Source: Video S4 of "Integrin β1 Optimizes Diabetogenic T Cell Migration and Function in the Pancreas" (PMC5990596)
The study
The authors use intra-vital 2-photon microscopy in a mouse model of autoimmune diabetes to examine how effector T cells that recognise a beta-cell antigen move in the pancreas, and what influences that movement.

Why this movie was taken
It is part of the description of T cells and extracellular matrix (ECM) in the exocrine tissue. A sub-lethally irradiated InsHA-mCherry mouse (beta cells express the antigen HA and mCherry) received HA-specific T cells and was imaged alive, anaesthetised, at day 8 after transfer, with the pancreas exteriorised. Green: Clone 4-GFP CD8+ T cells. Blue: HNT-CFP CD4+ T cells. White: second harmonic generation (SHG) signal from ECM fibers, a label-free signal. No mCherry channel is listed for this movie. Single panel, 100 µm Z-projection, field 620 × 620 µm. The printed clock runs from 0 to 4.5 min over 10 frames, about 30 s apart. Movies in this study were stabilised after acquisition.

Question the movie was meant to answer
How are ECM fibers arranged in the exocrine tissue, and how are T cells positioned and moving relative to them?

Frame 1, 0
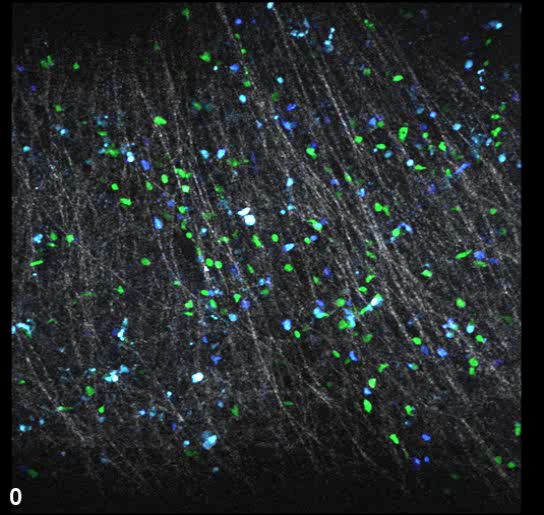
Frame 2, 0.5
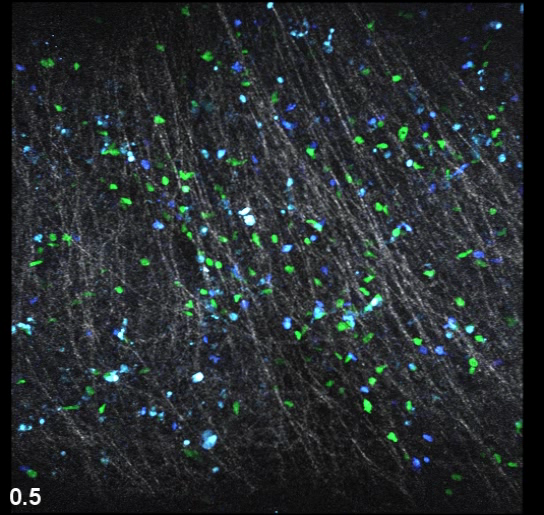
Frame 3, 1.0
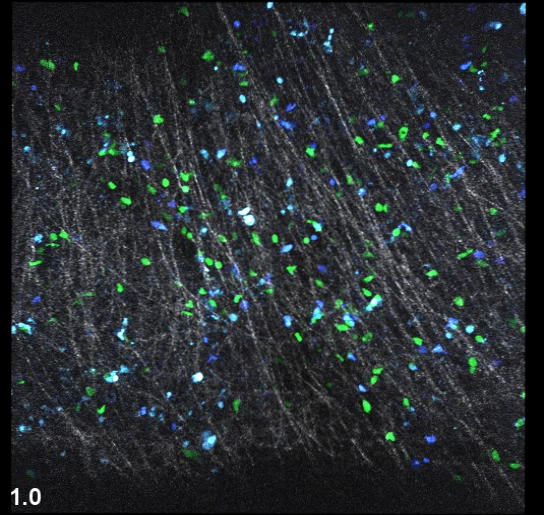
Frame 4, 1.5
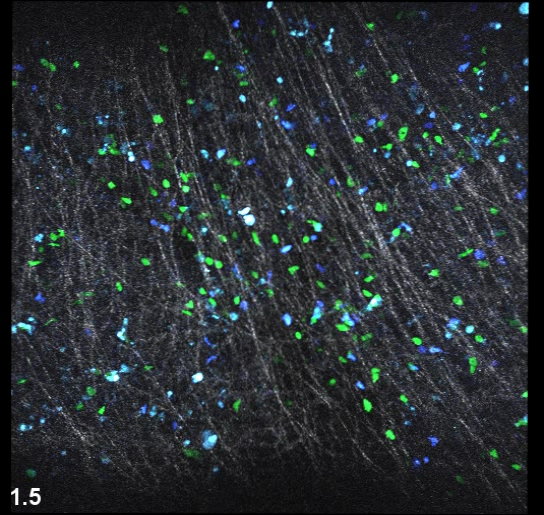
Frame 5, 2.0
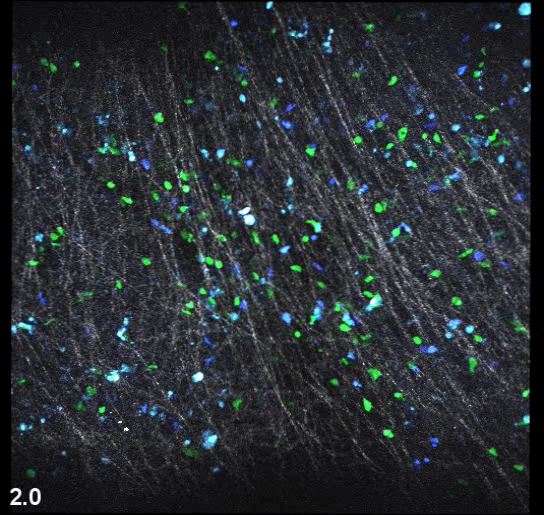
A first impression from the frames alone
Three CD8+ cells converge: two close and merge in projection, then the persistent crawler heads toward the same spot. Seen: two CD8+ cells close from about 23 µm apart to touching by clock 1.0 and look like one body by 3.0. The separate persistent crawler, which the notes describe only as fiber-aligned, runs toward that body. I estimate its gap falls from about 60 to 25-30 µm by 4.0, while a large CD8+ cell nearby stays put. Established: activated CD8+ cells can attract one another with chemokines in other settings. Inference: a local cue, perhaps a presenting cell or the CD8+ cells themselves, sets which way a cell goes along an axis the strands provide. Three cells in one projection could also converge by chance.

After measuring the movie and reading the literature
Three killer T cells converging: consistent with chance
Two killer T cells in the pancreas do meet and a third crawls part of the way toward them, but across this field only 5 of 37 moving cells head toward another close pair or its members, exactly the number expected if each cell's direction were flipped at random, so this movie gives no evidence that the cells attract one another.

The question is whether three CD8+ T cells in the exocrine pancreas come together because something draws them, or because crawling cells in a crowded field sometimes meet. What would decide it, their depth, a labelled presenting cell and chemokine blockade, is not in the movie.

The motion described is there. Two CD8+ cells close from 22.7 to 4.4 µm in 1.5 min and their outlines join. A third crawls 38.5 µm and its gap to them falls from 56.5 to 27.6 µm, while a large neighbour stays within 2 µm. The tissue is stable to 0.2 px.

The ending is weaker than the title. From about clock 3.0 the joined body has one cell's area while the lower-right image degrades. The body moves about 15 µm away and the crawler's gain nearly stops. Three-cell contact is never seen, and overlap in depth cannot be excluded.

For this one crawler, heading (49°), strand axis (53-55°) and bearing to the pair (48°) nearly coincide, so its path cannot tell guidance from attraction. Nor can I say fibres steer cells across this field: 15 of 37 movers lie within 30° of the local axis, where about 12 are expected, and the longest movers show no alignment.

Across the field, 5 of 37 movers converge on a partnered CD8+ cell; flipping each track at random gives 5.1±2.1. The reported cells are among the five. The nearest CD8+ cell is in front of 21 of 37 movers. Attraction of about 60% of movers would have been detected, about 30% would not.

Other movies cut both ways. S2 and S3 have more closing pairs than the null and S5 isotype more three-cell events; S2's and S5's excesses survive flow removal. But forward headings toward neighbours are null in S2 (59 of 125) and S3 (17 of 32), and S2 shows a smaller excess with time reversed. I leave these unresolved.

The source Discussion already says T cells follow each other for over 5 min, 1-2 events per 15-min movie, data not shown, and suggests paths of least resistance or chemokine trails. Homotypic CTL attraction is known in tumours, and CD4/APC/CD8 clusters in this model.

Verdict: one real event; attraction not supported. Chance is sufficient (about 75%, inference), and weak attraction is not excluded.

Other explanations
1. Following or a shared path of least resistance, or a chemokine trail (about 10%). The source Discussion says T cells follow each other for >5 min, 1-2 events per 15-min movie, data not shown. For: the crawler moves the same general way as the body late on. Against: it starts 56 µm away and does not retrace the pair's tracks; the movie is only 4.5 min.
2. Unlabelled presenting cell or local cue (about 8%). For: 9% of CD8+ cells were in CD4/APC/CD8 contacts in this model. Against: the body moves on rather than staying; no APC label.
3. CD8-to-CD8 chemokine attraction (about 5%). For: known in tumours; more closing pairs than null in S2 (137 vs 113±9) and S3 (117 vs 95±10). Against: null in S4; forward heading to the nearest cell is null in S2 (59 of 125 in front) and S3 (17 of 32).
4. Drift or stabilisation artefact (under 2%): excluded by a check.
Separate from cause: whether the 'merge' is contact or overlap in depth cannot be told.

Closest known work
PMC5990596 (source, opened): nearest. T cells following each other in the same tissue, with paths of least resistance or chemokine trails proposed; data not shown. Differs: following one behind another, not three cells converging.
PMC7669268 (opened in passages): CTLs engaging targets attract distant CTLs by CCL3/CCL4 through CCR5. Same: CD8 to CD8 approach. Differs: tumours with cognate target, mass recruitment, shown statistically.
PMC5778106 (opened in passages): same model; CD4/APC/CD8 contacts in the exocrine tissue and the suggestion that CD4/APC clusters attract CD8 cells. Differs: no CD8-CD8 headings.
What is left as new: only one unproven three-cell event.

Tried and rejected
Measurements against the chance reading, all kept: S2 closing pairs 137 vs 113±9, and 137 vs 105±9 after removing flow; S3 117 closing vs 73 opening (null 95±10 and 100±8) over the whole movie, 67 vs 57.5±7.7 closing in its first half after flow removal; S5 isotype three-cell events 23 vs 14.8±3.1, persisting after flow removal (23 vs 14.8±3.7). Closings outnumber openings in S4 (23/17), S2 (137/113), S3 and S5 isotype (37/33). Reversed-time cosine to nearest CD8+ cell is -0.14±0.06 in S2 and -0.29±0.13 in S3 (9 of 29 in front), meaning cells tend to end near a cell they moved toward; arrest on contact or linking at merges could also give this.
Why not accepted: in S2 a smaller closing excess appears in reversed time (112 vs 96±9); S5 isotype closings are at null; forward headings are null; many tests were made on non-independent pairs.
S4 pair closures from ≥18 to <12 µm: 2, null 2.8±1.5.
Failures: a check gave no output; the heading test on S5 crashed in a check, so it is untested there. Tracks are automatic, 2D and not hand-checked. Drift rejected.

